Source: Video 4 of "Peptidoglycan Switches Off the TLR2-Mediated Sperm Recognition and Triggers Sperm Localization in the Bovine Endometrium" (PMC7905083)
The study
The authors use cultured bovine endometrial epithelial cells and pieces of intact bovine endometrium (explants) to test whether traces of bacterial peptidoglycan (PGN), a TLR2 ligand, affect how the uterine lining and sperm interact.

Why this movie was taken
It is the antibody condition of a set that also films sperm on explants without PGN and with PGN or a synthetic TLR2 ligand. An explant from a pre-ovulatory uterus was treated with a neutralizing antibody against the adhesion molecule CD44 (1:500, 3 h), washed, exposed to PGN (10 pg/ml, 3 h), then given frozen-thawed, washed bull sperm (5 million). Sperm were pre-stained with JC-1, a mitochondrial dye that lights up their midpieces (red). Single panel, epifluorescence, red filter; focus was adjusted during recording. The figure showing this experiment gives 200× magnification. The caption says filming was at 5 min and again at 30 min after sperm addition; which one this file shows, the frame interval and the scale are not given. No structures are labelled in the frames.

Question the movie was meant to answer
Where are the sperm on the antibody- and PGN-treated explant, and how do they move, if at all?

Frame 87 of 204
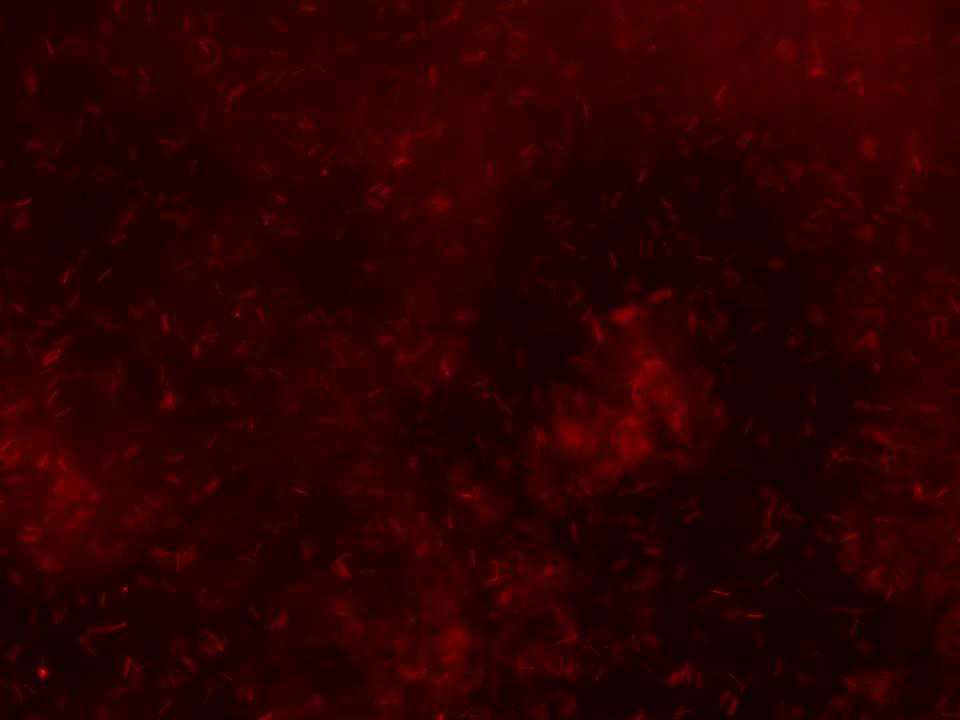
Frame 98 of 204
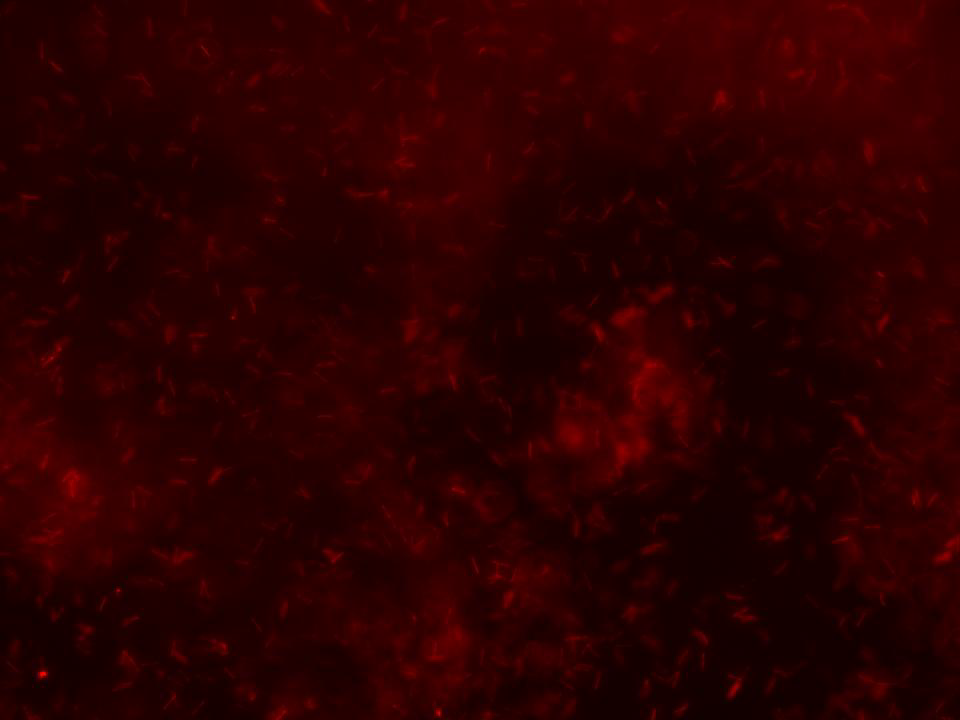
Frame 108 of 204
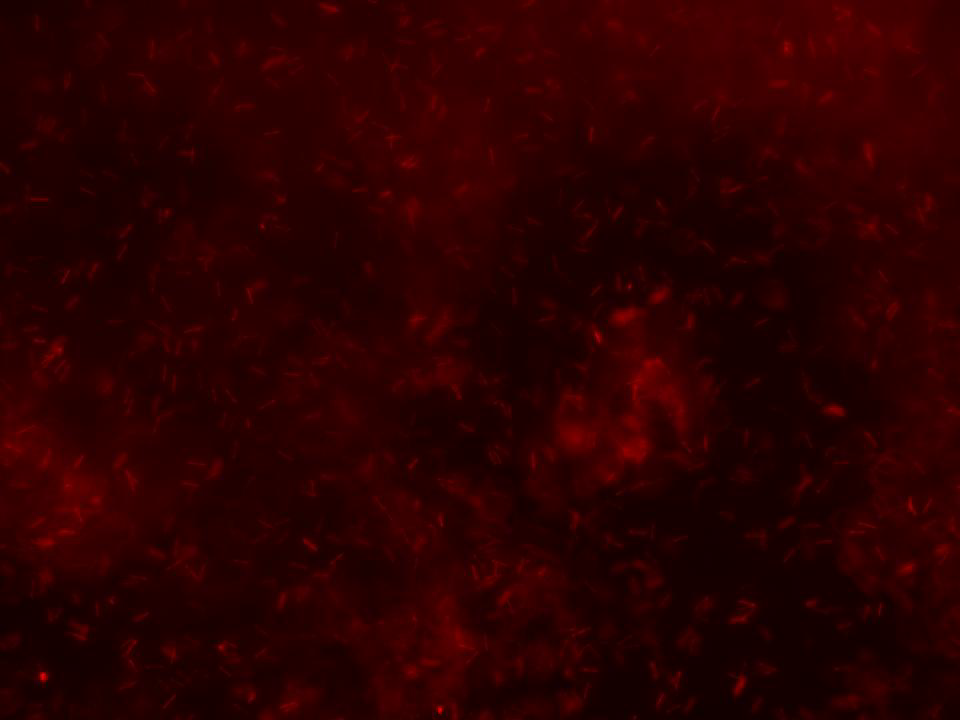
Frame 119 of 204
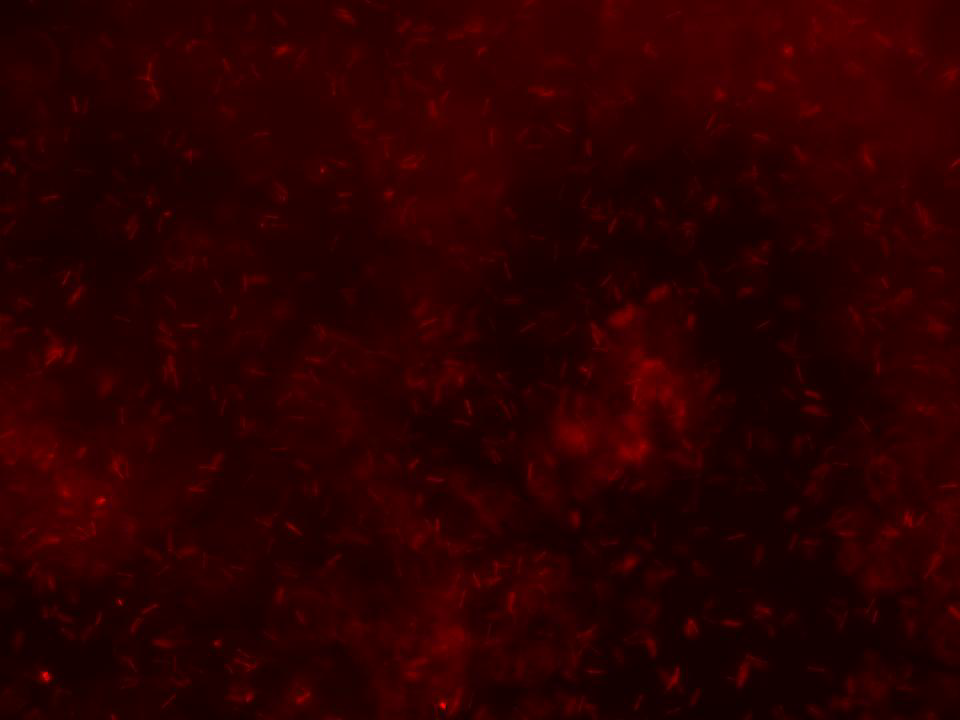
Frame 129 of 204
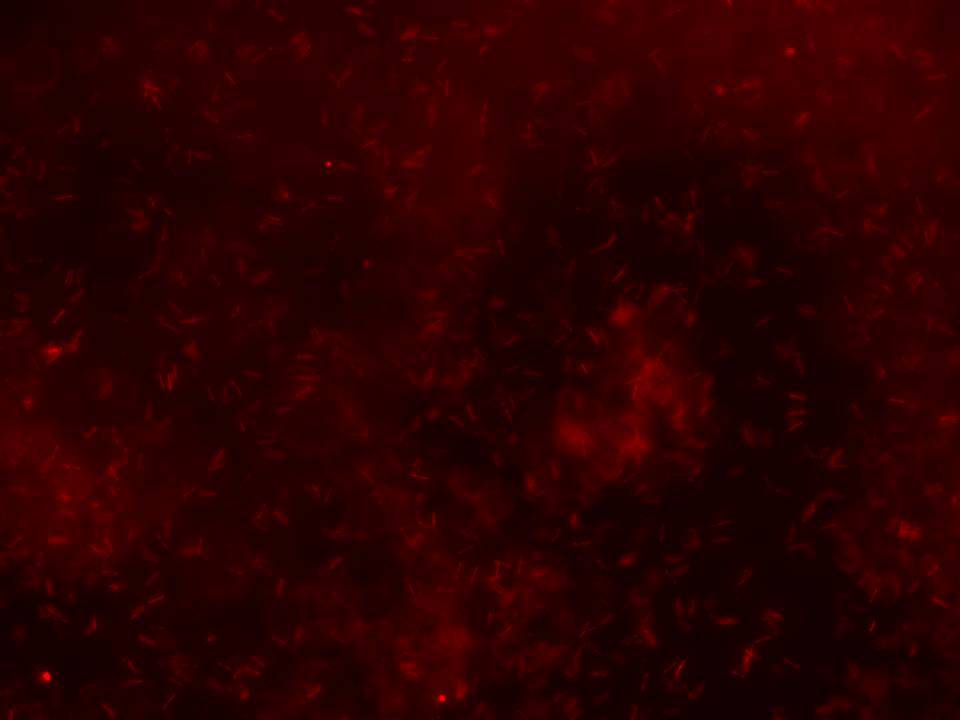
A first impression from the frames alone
Compact, point-like JC-1 signals appear one after another and then hold their sites while neighbouring sperm creep. Seen in frames: at least three very bright, nearly round signals, unlike the rod-shaped midpieces, appear mid-recording and hardly move afterwards. The lower-left one lasts from about frame 76 to the end and the upper-right one from about frame 122 to the end. The one left of the patch nudges rightward and dims late. The notes follow only the last. Inference: a midpiece seen end-on would look like this, so these may be sperm that tip upright, head toward the epithelium, and stay. If so, firm holding after anti-CD44 is rare but persistent, CD44-independent (or incompletely blocked), and the fixed fraction rises slowly even though the population shows no net shift. Settled dye aggregates or dead cells are a serious alternative.

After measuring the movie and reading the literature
One sperm-like rod shortens to a bright dot
In a film of bull sperm on antibody-treated cow uterus lining, one of three bright dots began as an unusually bright rod that shortened and nearly stopped moving, as a tilting sperm might, while the other two look like blurred spots coming into focus; none has been identified.

Bull sperm stained with JC-1 normally appear as short rods, their glowing midpieces. The first reader saw three compact dots arrive late and hold their sites while neighbours crept, and suggested sperm tipping upright on tissue treated with CD44 antibody.

What cannot be tested comes first. Heads are unlabelled, there is no z-stack, no dye-only control and no isotype-antibody movie. Identity, attachment and any role of CD44 therefore stay open.

All three dots are real, but only one of three goes from rod to dot. The lower-left object is present from frame 1, not frame 76. Between about frames 45 and 95 its long axis falls from about 8 to 5 pixels while its narrow axis stays near 4 and its total light changes little. Its displacement drops from 6.7 to 2.0 pixels per 15 frames. Later it lengthens again in other directions. Refocusing should narrow both axes, and neighbours grew less sharp, not sharper. A midpiece tilting toward end-on would look like this, and I give that about 0.45.

Several results count against it. From about frame 100 its brightest pixels clip, which weakens the late shape and direction readings. Its late light exceeds the 99th percentile of isolated rods, which tilting alone does not explain; a clump, pair or damaged cell fits. It is a single case. The automatic rod-to-round screen also flagged 10 control tracks (6 in Video 1, 4 in Video 3), not all inspected.

The other two dots begin as faint discs, at about frames 84-90 and 142-144, and shrink on both axes with no rod phase. They are best explained by coming into focus, and the Methods say focus was adjusted during filming. One of them then moves 17 pixels and dims. A further spot enters at the frame edge and travels upward.

Round signals as a class moved more than rods, 5.0 against 3.0 pixels per 15 frames, so a growing fixed population is not supported. Round signals are commonest in the movie without PGN, 37% of detections against 7% here and 4% in the two TLR2-ligand movies.

The paper reports sperm mostly swimming freely after antibody, and Figure 8E shows residual sperm at about the control level. It does not mention dots or orientation. The nearest paper opened shows bull sperm bound to oviduct by the head tip at about 30 degrees; mouse sperm spin around a tether. What is left as new is one ambiguous tilting object.

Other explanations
1) Focus change or axial settling: fits UR and C (about 0.7), which sharpen on both axes with no rod phase. Authors say focus was adjusted during recording. For LL about 0.1: one-axis shortening is not what refocusing gives, though a change in depth can sharpen an object while blurring its neighbours.
2) Small clump, sperm pair or debris that rolls: about 0.3 for LL. For: excess light, changing axis. Against: rod phase and roughly conserved light while shortening. Open for UR and C.
3) Damaged sperm with a bending or coiling midpiece: about 0.15 for LL. For: rod to dot with conserved light. Against: later re-elongation, itself weakened by clipping.
4) Compression, clipping or repeated frames: cannot make the f45-95 shortening, which spans many distinct, mostly unclipped frames (about 0.03), but can distort LL's later shape and axis.
5) A slowly rising fraction of sperm fixed despite anti-CD44: not supported. LL was present from the start, C moves and dims, another spot migrates, and round signals as a class are not steadier than rods (5.0 vs 3.0 px).

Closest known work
Nearest: PMC7536416 (opened, passages). Live bull sperm on bovine oviduct bind by the head tip at about 30 degrees with beating tails; immotile ones lie flat; some sex-sorted sperm rotate through 360 degrees. Same: orientation as a binding state. Differs: oviduct, no PGN or antibody, about 30 degrees not end-on, angle falling with time. Left as new: at most one apparent flat-to-steep change on antibody- and PGN-treated endometrium.
PMC4354980 (opened, passages): mouse sperm tether and many spin around the attachment site; vertical reorientation brightens the image. Differs: mouse, chamber surface, reflected light, faster.
PMC10766357 (opened, passages): JC-1 bull sperm on bovine endometrial explants swim over the luminal epithelium and some enter glands; no end-on signals in passages read.
PMC10206253 (opened, passages): hyaluronan-CD44 and sperm attachment; no orientation in passages read.
PMC10174305 (opened, search words found nothing).
PMC5680276 (abstract only): human sperm with tethered heads rotate around the tethering point.

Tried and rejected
Late arrival of LL: rejected. Shared rod-to-point history: rejected, 1 of 3. Round signals steadier as a class: measured the other way. Stage drift or global defocus: drift about 1 px and global sharpness flat; local refocusing not excluded for UR and C. Detector check: the spot screen finds LL, UR and the (442,696) spot, but not C as a long track, so its absences are weak; the rod-to-round screen flagged LL and the edge-entering (442,696) spot, plus one at the top edge going round to rod. Video 1 dots as a control: mostly pixel-static and some at glands, but of unknown identity. A search for end-on attachment gave irrelevant hits. My earlier statement that the named spots do not clip was wrong for late LL and is withdrawn.

